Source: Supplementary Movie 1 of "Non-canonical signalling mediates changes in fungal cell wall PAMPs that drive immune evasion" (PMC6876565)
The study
The authors grow the fungal pathogen Candida albicans under different host-related conditions, including with or without iron, measure how much β-glucan is exposed at the cell surface, and test how innate immune cells respond to the fungus.

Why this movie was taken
It is one of two example movies of the iron-replete control (12 movies in total, 4 from each of 3 mice); two other movies use iron-limited yeast. Wild-type C. albicans (SC5314) yeast were grown with iron, fixed with thimerosal and washed, so the yeast are dead, then mixed at 3 yeast per macrophage with live primary bone marrow-derived macrophages from C57BL/6 mice. Only the fungus received the iron treatment. Single greyscale panel, apparently transmitted light; no fluorescent marker is mentioned for this movie. Spinning disk microscope, one image per minute, first two hours after mixing (121 frames). No clock or scale bar is visible in the two frames checked.

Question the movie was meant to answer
How do the macrophages interact with the fixed yeast over two hours, and are any yeast taken up, how many, by which cells and when?

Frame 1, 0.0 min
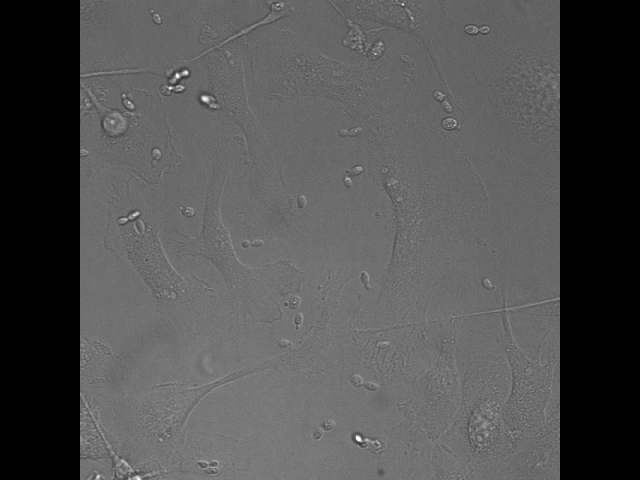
Live bone marrow-derived macrophages share this dish with dead *Candida* yeast, so only the macrophages can drive capture. The fixed yeast cannot bud, form hyphae or escape, and many are still joined as mother-bud pairs, caught in division when thimerosal killed them. A macrophage normally meets yeast by extending actin-driven lamellipodia and processes. Its receptors then bind the wall: from other work, Dectin-1 recognises β-glucan, which is largely masked by outer mannan but often exposed at bud scars, while lectins such as Dectin-2 and the mannose receptor bind mannans. Strong binding triggers a phagocytic cup that closes into a phagosome. The movie tests how often wall left by iron-replete growth leads to that outcome.

At the start, the macrophages are adherent and very thinly spread, some with long tails and others with broad, ruffled margins, a shape suited to searching. Most yeast lie singly or in pairs between cells or over thin lamellae, apparently not engulfed. A few are already at macrophage borders: a group of three sits at one end of an elongated cell, and a budded yeast lies by the ruffled front of its neighbour. Contact is therefore possible from the outset, but unlabelled transmitted light cannot separate yeast resting on a macrophage from yeast inside it.

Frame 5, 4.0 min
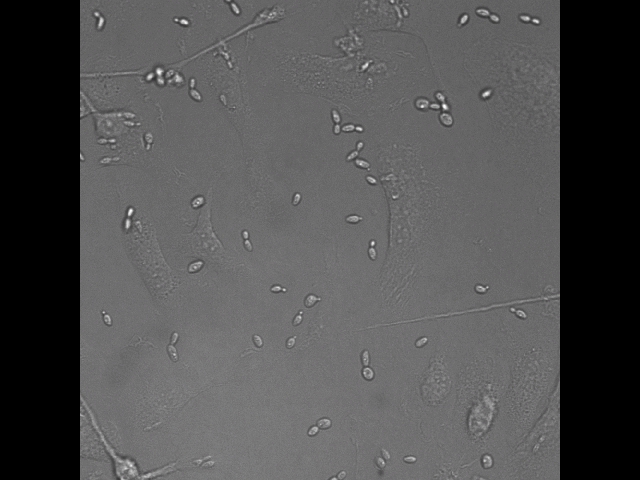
One macrophage, the rounded cell with a tail, has probably begun eating within minutes. Several budded yeast reach its margin at about 1 min. Over the next two minutes, crumpled membrane folds rise around individual yeast, each lasting about a frame or two. By 4 min the folds have subsided and about five budded yeast lie within its outline, having lost the strong dark rim that free yeast keep. This sequence fits receptor-triggered actin building phagocytic cups that close into phagosomes, with cytoplasm then reducing the refractive contrast. It also makes uptake more readable than I first suggested, though tight surface attachment is not fully excluded.

Uptake is uneven. The pair at the end of the elongated cell stays dark-rimmed after four minutes of apparent contact, while its pale neighbour may already be inside. Meanwhile more dead yeast come into view, probably settling from the medium and drifting, so early encounters depend partly on where they land.

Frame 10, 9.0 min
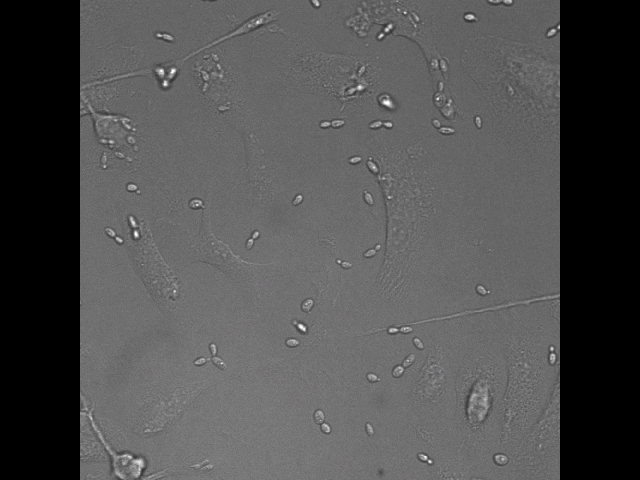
Several macrophages now appear to be engulfing yeast, and each event takes only about one to three minutes. A thin process from the upper macrophage reaches a yeast cluster. Folds crumple over it from 6 min, and by 9 min about five pale yeast lie in a row along the widened process. The thin cell beside the long tail raises similar folds from 6 min and now holds several yeast. This supports the phagocytic-cup reading, with actin-driven membrane wrapping each target and then relaxing.

The elongated macrophage is most telling. At its far end, a single yeast is wrapped at 6 min and lies inside the outline by 7 min, yet the pair at its other end pivots, dark-rimmed and probably only tethered. The cell can therefore eat, so local membrane, receptor engagement or wall exposure may decide uptake. The large cell with a smooth concave edge also still leaves a touching yeast outside. Near the central macrophage, another pair has just acquired spiky folds, so capture there looks unfinished.

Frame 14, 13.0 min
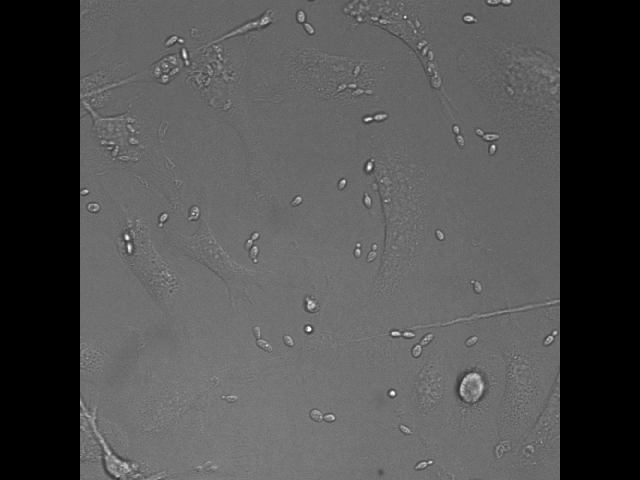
Uptake continues, and macrophages that have already fed are now moving their cargo. The thin bipolar macrophage does both halves of this quickly: the bright cluster on its narrow process rounds into a compact mass by 10 min, and by 13 min several pale yeast fill a local swelling there. The central macrophage's spiky folds are gone by 10 min, leaving pale yeast within its outline, and it takes a second pair the same way by 12 min. The upper macrophage shortens its process, drawing the row of yeast toward its body and leaving a thin trailing strand, probably through actomyosin contraction.

The elongated macrophage has probably now engulfed its tethered pair. After about 11 minutes of pivoting, a curved fold rings the pair at 12 min, and at 13 min only pale, blurred yeast lie at that spot. The delay suggests that receptor engagement had to build, or a receptive wall region had to turn into contact. The bright pair now over the cell is probably a second one, which stood beside it at 12 min. Yeast beside the concave-edged cell remain outside.

One macrophage rounds up without obvious yeast contact, perhaps entering mitosis or detaching. The thin cell beside the bipolar one ruffles strongly again as a budded yeast lies near its edge.

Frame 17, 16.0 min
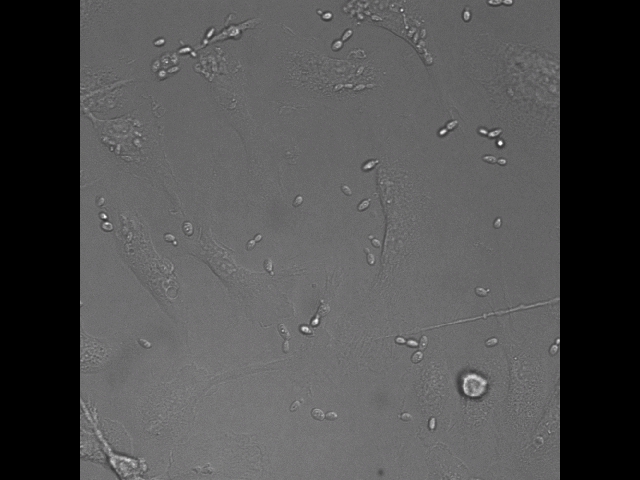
The elongated macrophage has probably just taken in the second pair that was swinging over it. The pair is bright at 15 min, with crumpled membrane beside it, and at 16 min a pale pair-like outline lies at the same place within the cell, while other yeast sit free off the border. That is the quick loss of brightness expected when a cup closes and cytoplasm surrounds the cargo, so a swinging tether can still end in uptake. At its far end, a ruffle at 14 to 15 min is followed by a round vacuole at 16 min. The timing favours a macropinosome, though an emptying phagosome is possible.

Elsewhere the macrophages mostly reshape around cargo. The upper macrophage keeps shortening its loaded process, drawing the yeast closer to its body while the fine strand behind remains. The bipolar macrophage's long arm retracts from its yeast cluster, and by 16 min the outline around those yeast is faint and their rims darker, so some may be only surface-bound.

The concave-edged cell still has yeast outside despite close approach. The central macrophage ruffles without clear capture. The rounded macrophage stays round and undivided, leaving mitosis or detachment unresolved.

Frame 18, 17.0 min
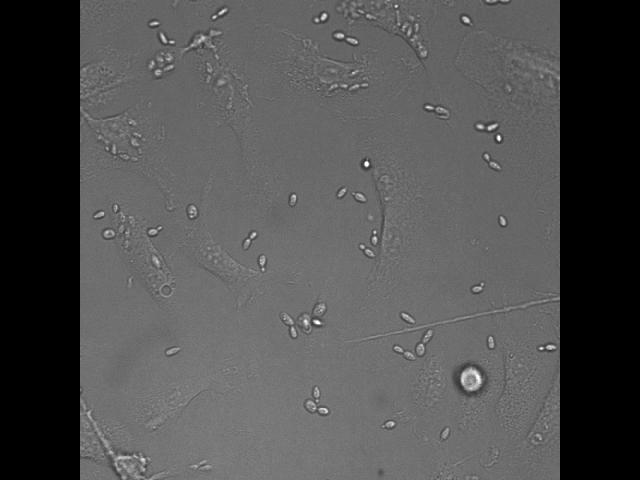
The bipolar macrophage contracts sharply this minute. Its long arm collapses into a short, spiky body, probably by actomyosin contraction and loss of adhesion. The neighbouring pair of yeast ends up clear of the cell, while the dark-rimmed cluster beyond its tip does not follow, which strengthens the doubt that those yeast are inside. In contrast, the upper macrophage keeps its packed yeast, and the cell with the row of yeast retains them while its ruffled margin spreads.

A yeast in the small group below the concave-edged cell is now ringed by folded outline, and a yeast beside the upper macrophage's trailing strand has a curved fold along one side. Both could be early cups, but a focus change sharpens rims generally, so neither is secure.

Yeast beside the concave-edged cell remain outside. The elongated macrophage's round vacuole persists, and a budded yeast now reaches its flank. The rounded macrophage becomes smoother but does not divide.

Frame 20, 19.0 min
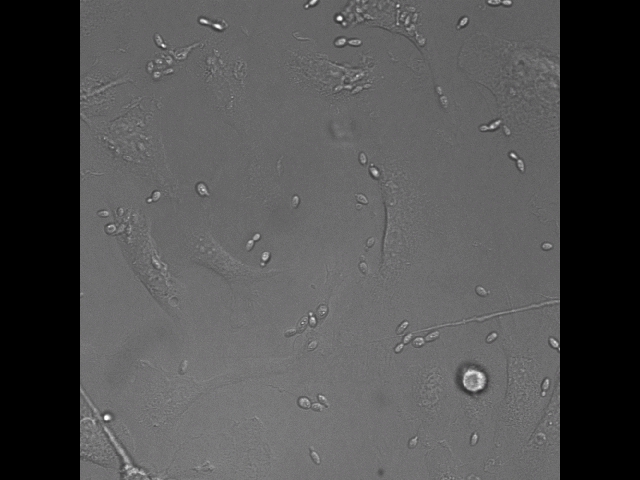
The macrophages are reaching toward yeast and pulling on them more than clearly engulfing new ones. The lower-left macrophage spreads a very thin lamella and fine strands toward the yeast groups below the concave-edged cell. The earlier ringed yeast is now pale beside a faint curved margin, which fits an advancing cup, but rims are softer across the field, so uptake stays unproven.

The pair on the upper macrophage's trailing strand loses its fold within a minute, then lies pale along the strand, closer to the body. It is probably firmly attached and perhaps enclosed. Two pairs line up at the long tail's fading tip, still rimmed and apparently outside.

I should correct the bipolar cell: its contracted body draws up to the yeast cluster, so the cluster is probably bound to it, perhaps as an anchor, though still not clearly inside.

The elongated macrophage's flank yeast appears to move off uncaptured. The rounded macrophage bulges at 18 min, then is single and round again, with no division.

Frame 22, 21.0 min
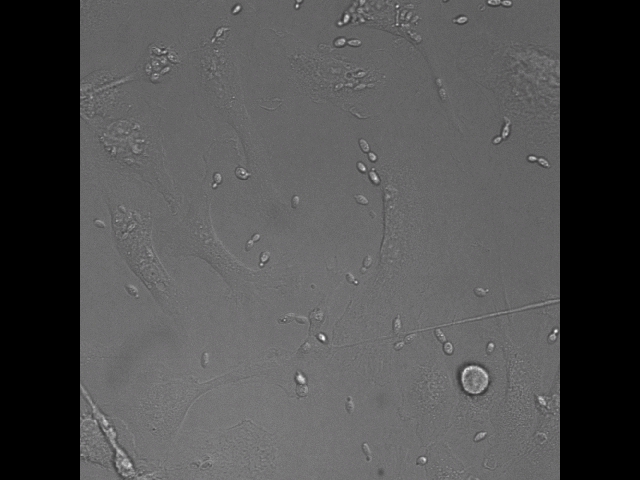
The elongated macrophage keeps feeding at the end where it had earlier only tethered yeast. At 19 min a large round yeast still sat dark-rimmed at that margin; from 20 min its rim is gone and it is probably one of the pale yeast within the outline, among those taken a few minutes before. Contact to apparent closure took about a minute or two here, against more than ten for its first pair, so the same stretch of membrane can be slow or quick. Its round vacuole is no longer clear.

In the small group below the concave-edged cell, two yeast are swathed in crumpled membrane by 20 min and lie pale along thin processes at 21 min, strengthening the cup reading. A bright neighbour remains apparently free.

The bipolar macrophage has rounded into a compact mass with its yeast cluster. A budded yeast that lay beside the cluster gains folds at 20 min and sits against the mass at 21 min, so this cell is still capturing and uptake of the cluster is plausible again. Elsewhere, thin lamellae spread quickly toward budded yeast, including from the cell beside it. The concave-edged cell still has yeast outside, and the rounded macrophage has not divided.

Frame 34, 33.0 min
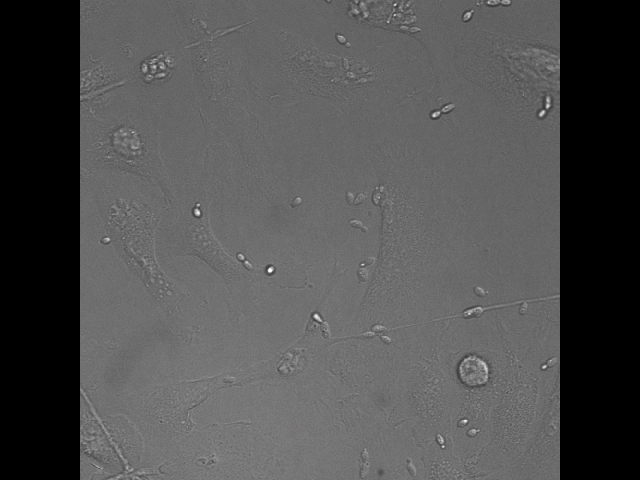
The macrophages now gather bound yeast along thin processes. The lower-left macrophage gives the clearest example: the yeast it was wrapping line up along its process by 25 to 29 min, another lands on them at 31 min, and all are packed into a crumpled swelling by 33 min. That fits cup closure followed by inward transport, probably by actomyosin contraction or motors on microtubules. Two yeast, one strongly refractile, stay at the tip, apparently outside.

The upper macrophage steadily draws its strand-bound pair to the cell body over the 12 minutes. The central macrophage takes another pair: bright among folds at 24 min, pale by 26 to 28 min. The small spindle-shaped macrophage instead only tethers yeast, one budded yeast at its upper end from about 24 min and a pair at its lower end from 28 min, and both keep turning. On the long tail, yeast have been bound since 23 min, and one pair lies in a spindle-shaped bulge, perhaps enclosed.

The first macrophage to feed contracts around its cargo, and round vacuoles appear in the elongated cell's far end. The rounded macrophage flattens and roughens at 22 to 31 min, then rounds up again by 33 min without dividing, so its adhesion is probably fluctuating.

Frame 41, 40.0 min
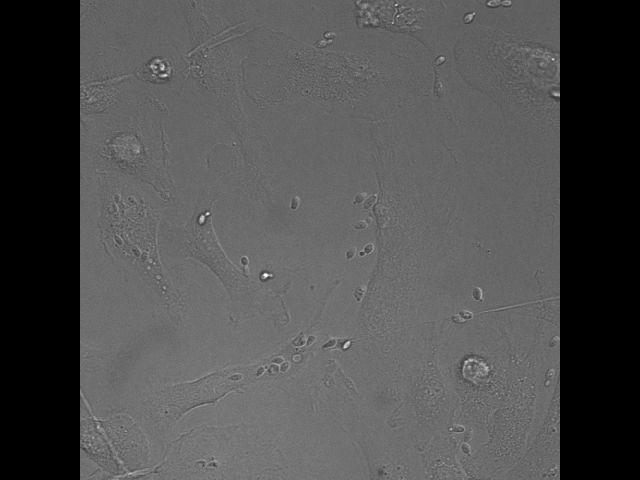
The lower-left macrophage has probably extended its meal to the yeast held at its process tip. That pair stayed strongly refractile until about 36 min. By 38 min crumpled folds lay there, and by 39 min the yeast sat within the process, matching the earlier timing of cup closure. Its packed cargo also loosened into a row, so bound or engulfed yeast do not move only inward.

The upper macrophage's trailing strand gained new prey: a free group drifted onto it by 39 min and is now aligned along it, attached but not clearly enclosed.

The focal plane shifts at 39 min, so rim darkness is no longer a safe guide to uptake. The shift does reveal several yeast within the elongated macrophage's outline, so earlier counts were probably too low. The concave-edged cell may have taken one where folded yeast sat at its upper edge, but most neighbours remain outside. The long tail thins beside its bound yeast. The rounded macrophage remains undivided.

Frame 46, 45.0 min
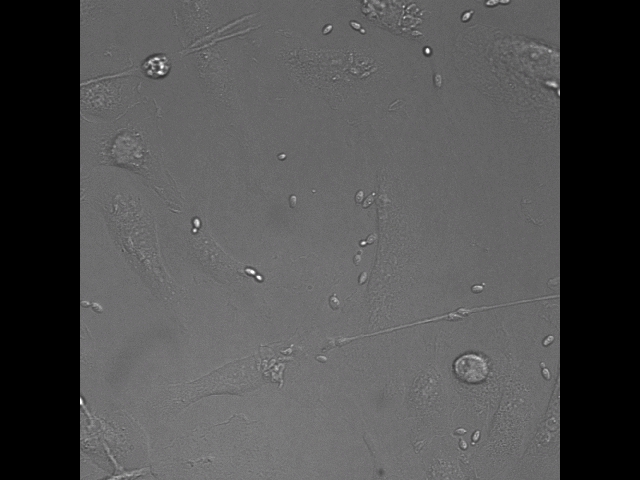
The spindle-shaped macrophage swallows a yeast while the pair beside it stays tethered. A bright budded yeast at its lower tip has a curved fold along one side at 41 min and a thin complete ring at 42 min, loses its bright halo at 43 min and lies dull within the cell end by 44 min. That is the clearest cup so far, closing in about three minutes. The neighbouring pair, in contact for longer, stays bright and keeps swinging, so the cell's machinery works and the difference probably lies in the contact, perhaps in how much wall ligand each yeast offers.

The lower-left macrophage pulls its catch into a compact load. From 40 to 44 min, the yeast strung along its process bunch into a rounded mass, crumpled by 45 min, as the process shortens, probably through actomyosin contraction. The yeast last wrapped at its tip follow inside the outline.

The long tail, thin and faint at 40 min, becomes a sturdier strand, only partly explained by focus. Its end holds two yeast, and a separate refractile yeast beside them comes free. Its spindle bulge still grips a pair. Beside the concave-edged cell, yeast shift but remain outside, fitting weak binding. The rounded macrophage is smoother and slightly oval, still undivided.

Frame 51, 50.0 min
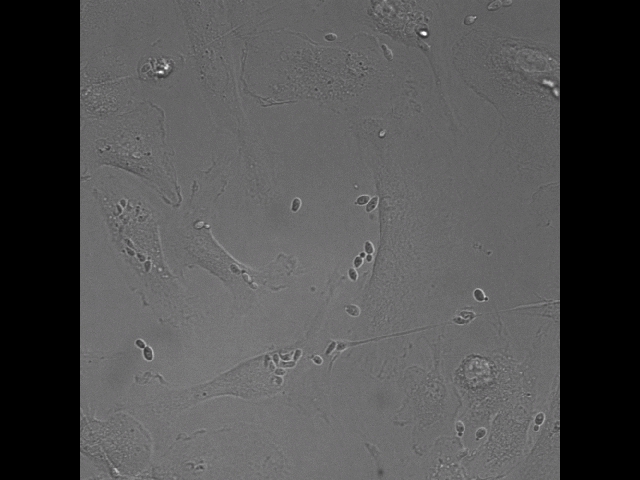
The upper macrophage is hauling in prey already attached to its strand. Over five minutes, the strongly refractile yeast and the one behind it move steadily toward the cell body, and both reach its margin while the strand stays extended. Surface-coupled actin flow or motors on microtubules could pull them; neither is clearly enclosed.

The lower-left macrophage keeps about seven yeast packed near its leading end, with little further transport toward the nucleus. Focus alternates between frames, but a similar plane at 49 min shows the crumpled load flatter and more spread, fitting folds relaxing around cargo.

The tail's end still holds its two yeast, with a third just beyond it.

Beside the concave-edged cell, yeast shift without uptake while another drifts in near its upper tip, so landing still depends on passive motion. The spindle-shaped macrophage keeps its swallowed yeast, dull, just inside the end and spreads a thin lamella past the bound pair, which is still outside. The rounded macrophage turns rough and flatter-looking, probably beginning to respread, still undivided.

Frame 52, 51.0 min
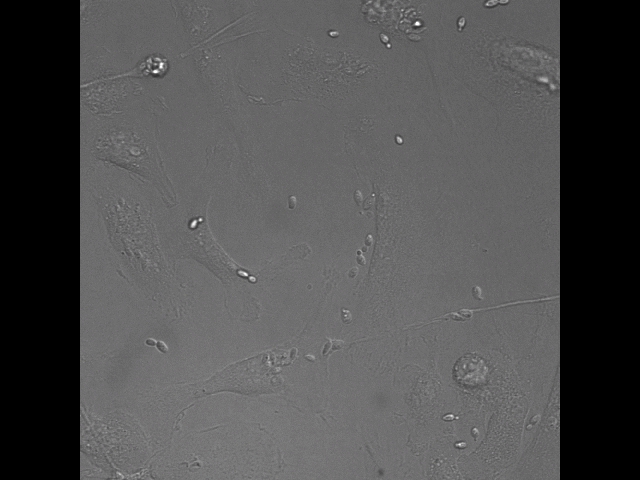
The spindle-shaped macrophage keeps hold of the yeast at both ends without clearly swallowing them, while it redirects its protrusions. Its broad ruffle beyond the lower pair narrows, and a faint thin lamella spreads from the side of that end, fitting local actin turnover and continued searching. The focal plane has shifted again, but this helps. The end-bound yeast now shine strongly while the lower-left macrophage's packed load turns faint in almost the same place, so the former probably sit higher, on the surface, and the latter lie deeper in cytoplasm. That is suggestive, not proof.

The upper macrophage draws its last two yeast slightly closer, and the tail still holds its bulge and tip pairs. The concave-edged cell still has its yeast outside; one near its upper tip shifts away, as unbound dead yeast would. The rounded macrophage remains rough and low in contrast, with granular cytoplasm around it, despite the focus change. That fits a cell flattening back onto its substrate.

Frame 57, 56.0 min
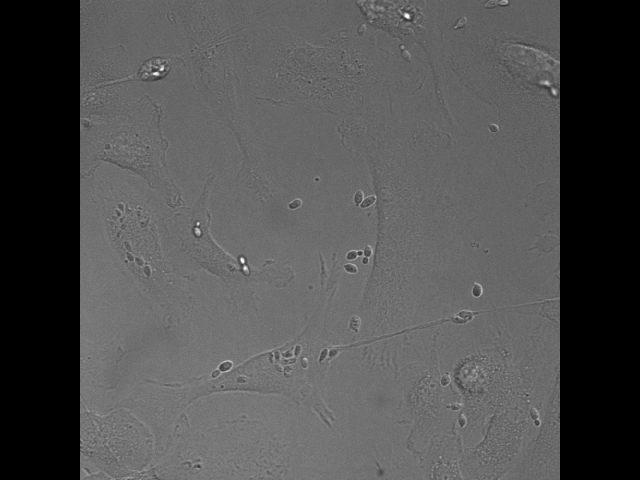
The spindle-shaped macrophage is holding its lower yeast pair by a small patch rather than enclosing it. From 52 to 56 min the dead pair swings through about half a turn, its outer member pointing down, then outward, then up, while the other end stays at the cell tip. Few engaged receptors, or too little exposed ligand, could permit such pivoting without building a cup. The budded yeast at the opposite end turns too and also remains bright. The dull yeast near the lower tip, the one ringed by membrane ten minutes earlier, stays within the outline and does not share the swing, as expected for cargo inside.

In the neighbouring large oval macrophage, about eight yeast keep nearly the same arrangement whenever focus reaches them, as expected for cargo held in cytoplasm.

A free budded pair tumbles onto the lower-left macrophage's upper edge by 56 min, a passive arrival with no cup yet; its packed load stays put. The tail keeps both its pairs, and the concave-edged cell's neighbours shuffle without clear uptake. The rounded macrophage stays flattened and granular, and single.

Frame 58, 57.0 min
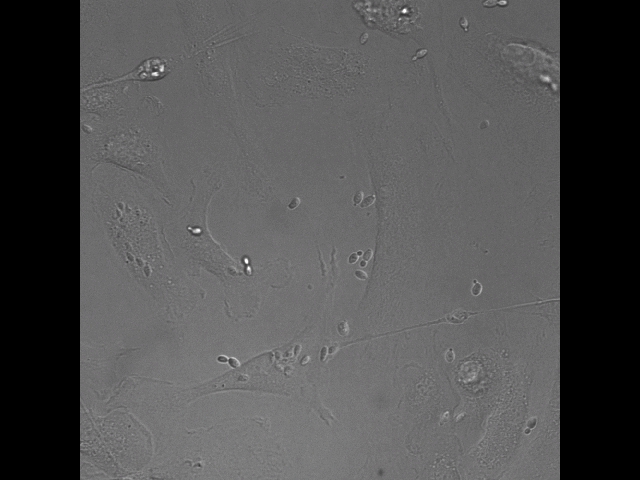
The spindle-shaped macrophage is sending out new lamella while still only tethering its yeast. In one minute a very thin sheet with a scalloped margin appears below its lower end, beside the fainter earlier one, fitting fast branched-actin growth. It advances into open space rather than around the bright pair at that tip, so the cell can build protrusions but is not shaping a cup there. The budded yeast at its upper end swings again, as loosely held as the lower pair.

The newly arrived pair on the lower-left macrophage also pivots: the larger yeast now touches the margin and its partner points away. Attachment by a small patch is likely, without a visible cup. That macrophage's far end spreads a ruffled lamella, while its packed yeast stay put. The tail's bulge shifts slightly toward its tip with its yeast, which look paler, perhaps partly from focus. Yeast beside the concave-edged cell remain outside.

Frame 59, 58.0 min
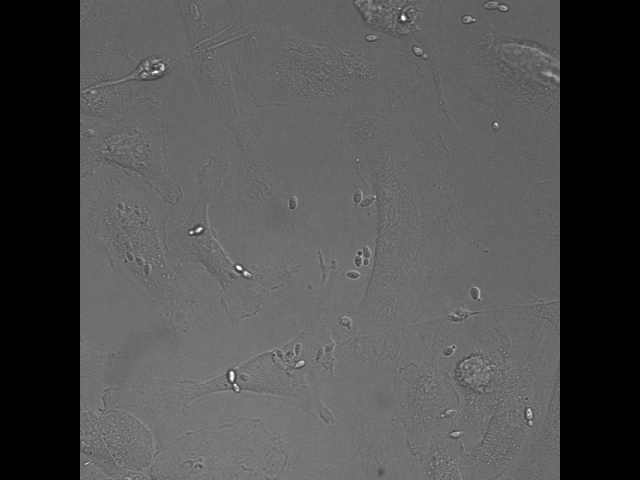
A crumpled sheet has appeared beside the two yeast at the tail's tip. Within a minute, angular membrane runs alongside the pair and beyond it, where only yeast were visible before. That speed fits local branched-actin assembly. It may be a first attempt at a cup or a searching ruffle, and it may belong to the tail or to the lower-left macrophage, whose margin now comes close to the same yeast; closure is not visible. The shaft looks much fainter, partly from focus, while the spindle bulge is more creased around its pair.

On the lower-left macrophage, the newly arrived pair has moved from the margin to lie across the narrow arm. It shines strongly over dull cytoplasm, so it is probably held on the upper surface, not engulfed. The single refractile yeast near the tail's tip now overlies this cell's packed end, also bright.

The spindle-shaped macrophage's lower pair swings again, still bright. A fine thread with a round tip now projects from near the upper edge of the concave-edged cell, perhaps a filopodium; the yeast nearby pivot but remain outside.

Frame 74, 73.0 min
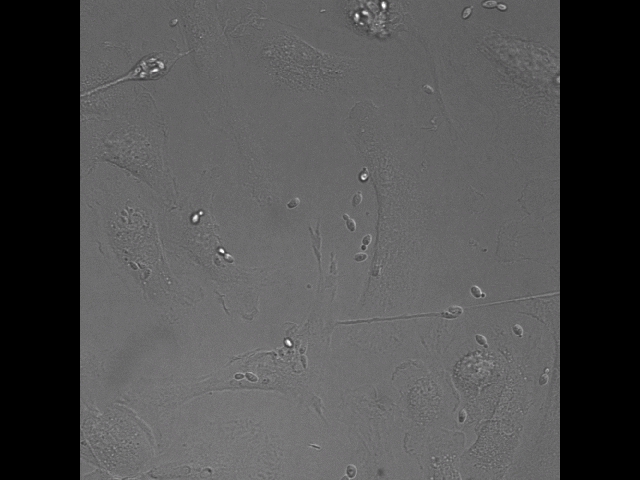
The concave-edged macrophage has probably taken its first clear meal. A dead yeast reaches its lower tip by about 60 min and stays at the margin until 68 min. By 70 min it is pale within the outline, and by 73 min what is probably the same yeast sits higher up inside the edge. That fits slow engagement, quick cup closure, then actomyosin- or microtubule-driven transport. The other yeast beside it still pivot freely; one bright yeast shifts up the border, probably on the surface.

The lower-left macrophage gains yeast in two ways. Folds surround the pair lying across its arm at 60 min, and from 61 min both lie pale in the cytoplasm and stay there. It also acquires the tail-tip pair: the two yeast part from the tail by about 61 to 64 min, move against its packed load by 66 min and lie within its outline from 68 min. One macrophage has taken over prey that another had bound, probably by forming the stronger attachment. A refractile yeast still sits on its edge, and the tail is left a bare, firm rod with its bulge pair.

The spindle-shaped macrophage's tethered yeast still pivot brightly. The rounded macrophage has respread into a broader granular cell, single, so its rounding was probably detachment rather than division.

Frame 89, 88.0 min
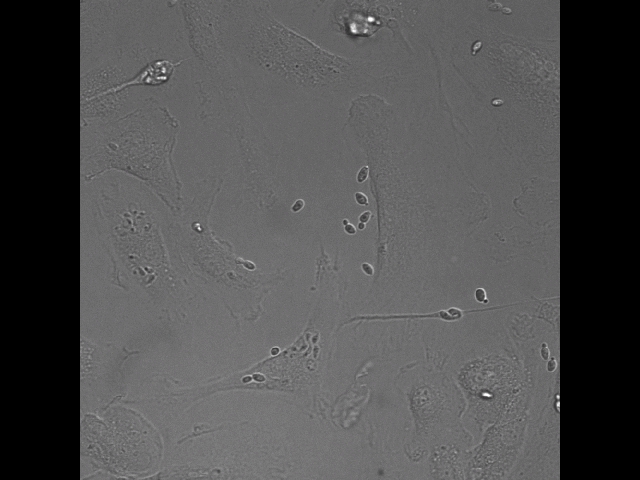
The macrophages are mostly retaining earlier prey, with little new uptake. The lower-left macrophage smooths its folded upper margin by 76 min, leaving about four or five yeast packed at one end, as expected when actin folds relax around cargo. Its pair sharpens to dark rims with focus, but keeps its orientation for 15 minutes. That steadiness supports enclosure or firm binding better than rim contrast does. A refractile yeast instead slides slowly along the margin, apparently still outside.

Below the tail, the granular macrophage that was rounded earlier acquires a yeast, which moves from its border to the cell body by 83 min, then stays. It shines strongly, so surface capture is likelier than engulfment, but the cell is again adherent enough to bind prey.

The concave-edged cell's presumed meal shifts slightly further up inside the edge, supporting uptake, while its neighbours reshuffle outside. The spindle-shaped macrophage's tethered yeast still change orientation, more slowly at its lower end. The tail's bulge keeps its pair.

The cargo-laden upper macrophage changes most: by 79 min a tall, refractile ball stands where its body lay, beside a flat part still holding pale round compartments. The ball loosens briefly at 88 min. Probably the cell is losing adhesion by cortical contraction, though a second cell on top is possible.

